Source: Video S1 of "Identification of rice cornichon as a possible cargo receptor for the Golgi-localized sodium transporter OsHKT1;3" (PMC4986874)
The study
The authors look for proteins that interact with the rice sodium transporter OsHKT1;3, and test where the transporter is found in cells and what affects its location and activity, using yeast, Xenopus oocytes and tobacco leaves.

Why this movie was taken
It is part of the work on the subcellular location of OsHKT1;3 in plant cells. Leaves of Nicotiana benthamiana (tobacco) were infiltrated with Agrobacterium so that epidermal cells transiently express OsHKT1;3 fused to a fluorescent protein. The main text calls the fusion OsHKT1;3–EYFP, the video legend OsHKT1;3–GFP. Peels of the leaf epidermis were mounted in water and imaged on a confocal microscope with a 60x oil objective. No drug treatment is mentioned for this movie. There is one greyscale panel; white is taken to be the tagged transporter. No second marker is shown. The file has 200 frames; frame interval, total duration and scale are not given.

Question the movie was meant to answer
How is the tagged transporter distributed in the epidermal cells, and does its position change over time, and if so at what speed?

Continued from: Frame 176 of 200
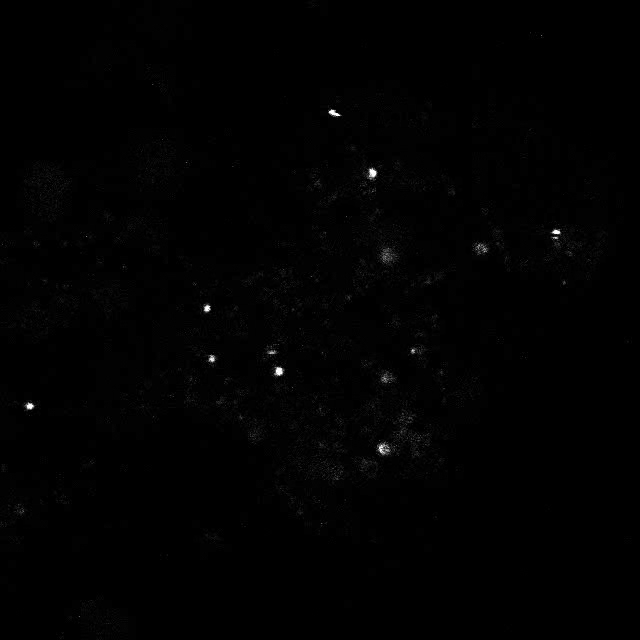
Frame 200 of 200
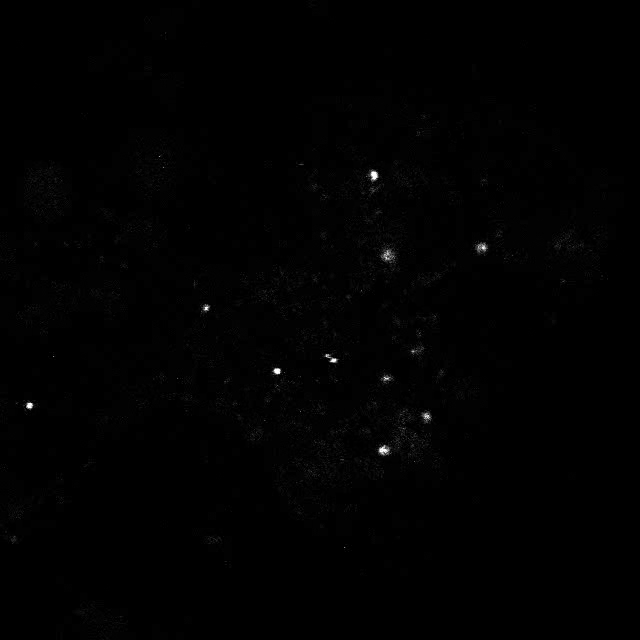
The cell ends as it began, carrying some OsHKT1;3 compartments rapidly past others that it holds in place. In the far lobe, one compact body holds within about half its width from frame 177 to 180, lies about two widths away in 181, and cannot be followed after that. This is the movie's clearest short pause followed by a departure, as expected of a stack that releases and re-engages actin.

The middle is nearly free of fast traffic in 184 and 188, with a single bright body in 185. Two jagged bodies then appear in 192. One of them can be followed past the resident that now stands at the old ring site, in steps of about half a width to one and a half widths from 192 to 196, without moving it. By 197 a body lies about four widths farther on and creeps by a width or less per frame to 200, perhaps the same compartment after one quicker step.

Four places that showed faint rings or halos at the start now hold bright compact bodies, while the lower central body and the patch's spot have faded away. Slow movement of the focal plane through bodies anchored at different depths explains both. The body that arrived near frame 138 still holds. This punctate, stop-and-go behaviour fits Golgi stacks on actin, but neither is labelled. No continuous plasma-membrane outline emerges, and without a time interval or scale, absolute speed cannot be given.

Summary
The tobacco epidermal cell concentrates OsHKT1;3 in separate compact bodies, probably Golgi stacks, and handles them in two main ways. Some are held in place, most likely by tethering. Others travel in brief, irregular runs, probably pulled by myosin along actin. In frames 1–24 mobile bodies cross the middle and far lobe past near-stationary ones. A few bodies switch or fall between these states: the upper central body creeps about three of its own widths by frame 30 and then stops; one body in the outer part of the lobed area roams slowly in frames 45–66; another arrives in frame 138 and holds to 200; and one in the far lobe pauses in 177–180 and then leaves. Fast traffic is patchy but never ceases for long. Beneath this, the focal plane appears to shift slowly through the cell. The lower central body and two other residents fade in place, while the upper central body sharpens again and four sites of faint rings or halos become compact bright bodies by 200. Part of the general decline in signal is probably bleaching, since even the sharp fixed body loses more than half of its total signal.

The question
The movie answers this partly. Distribution is clear: OsHKT1;3 lies mainly in scattered bodies at several depths, with weak diffuse signal and no continuous plasma-membrane outline (frames 1, 103, 200). Without a second marker, Golgi identity is likely but unproven, and this one focal plane cannot exclude low plasma-membrane levels. In other work the rice cargo receptor OsCNIH1, found in the ER and Golgi, is described as interacting with OsHKT1;3 (PMC10259512), which fits passage through the early secretory pathway. Change over time is also clear: bodies relocate (frames 3–6, 19–24, 192–200) while the fixed body moves by less than a fifth of its width over the whole movie, which excludes sideways drift of the peel, though not drift in depth. Speed is only relative. The best-held residents move less than about a tenth of a width per frame, slow travellers about half to one and a half widths (192–196), and fast ones two or more, often too far to link. Broken tracks and the missing interval and scale prevent absolute speeds.

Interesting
1. The upper central body creeps in two legs, then locks (frames 1–12, 22–30, then to 200). Its typical step drops from about half a width to less than a tenth, so a slow compartment was probably captured at an anchoring site, perhaps on the ER. The arrest is near certain, the anchoring moderately so. In Arabidopsis leaf epidermal cells, optical tweezers show Golgi bodies physically linked to the ER, with the golgin AtCASP contributing (PMC5853478). Imaging ER and actin markers together, or trapping the body before and after it stops, would test this.

2. Mobile bodies pass beside anchored ones without dragging them (frames 97–107, 192–196). This favours attachment of each body to its own track over bulk streaming, though firm tethers could resist flow. My confidence is moderate: in tobacco leaf cells organelles can move independently yet still be influenced indirectly by other organelles (PMC13680970). Latrunculin B or dominant-negative myosin XI tails, with inert tracer particles to report flow, would help separate these.

3. The faint rings are probably not organelles but transporter bodies out of focus. The ring with the central dot tightens from about frame 100, closes to a disc by 151 and is a bright compact body by 176, all in one place, and the upper central body looks hollow in frames 30 and 33 only as it blurs. My confidence is fairly high, because several sites follow the same sequence while other residents fade. A water-mounted peel under an oil objective makes such distortion likely. It means that single-plane counts miss bodies at other depths. A z-stack, and a water-immersion objective, would settle it and separate this from stacks turning face-on.

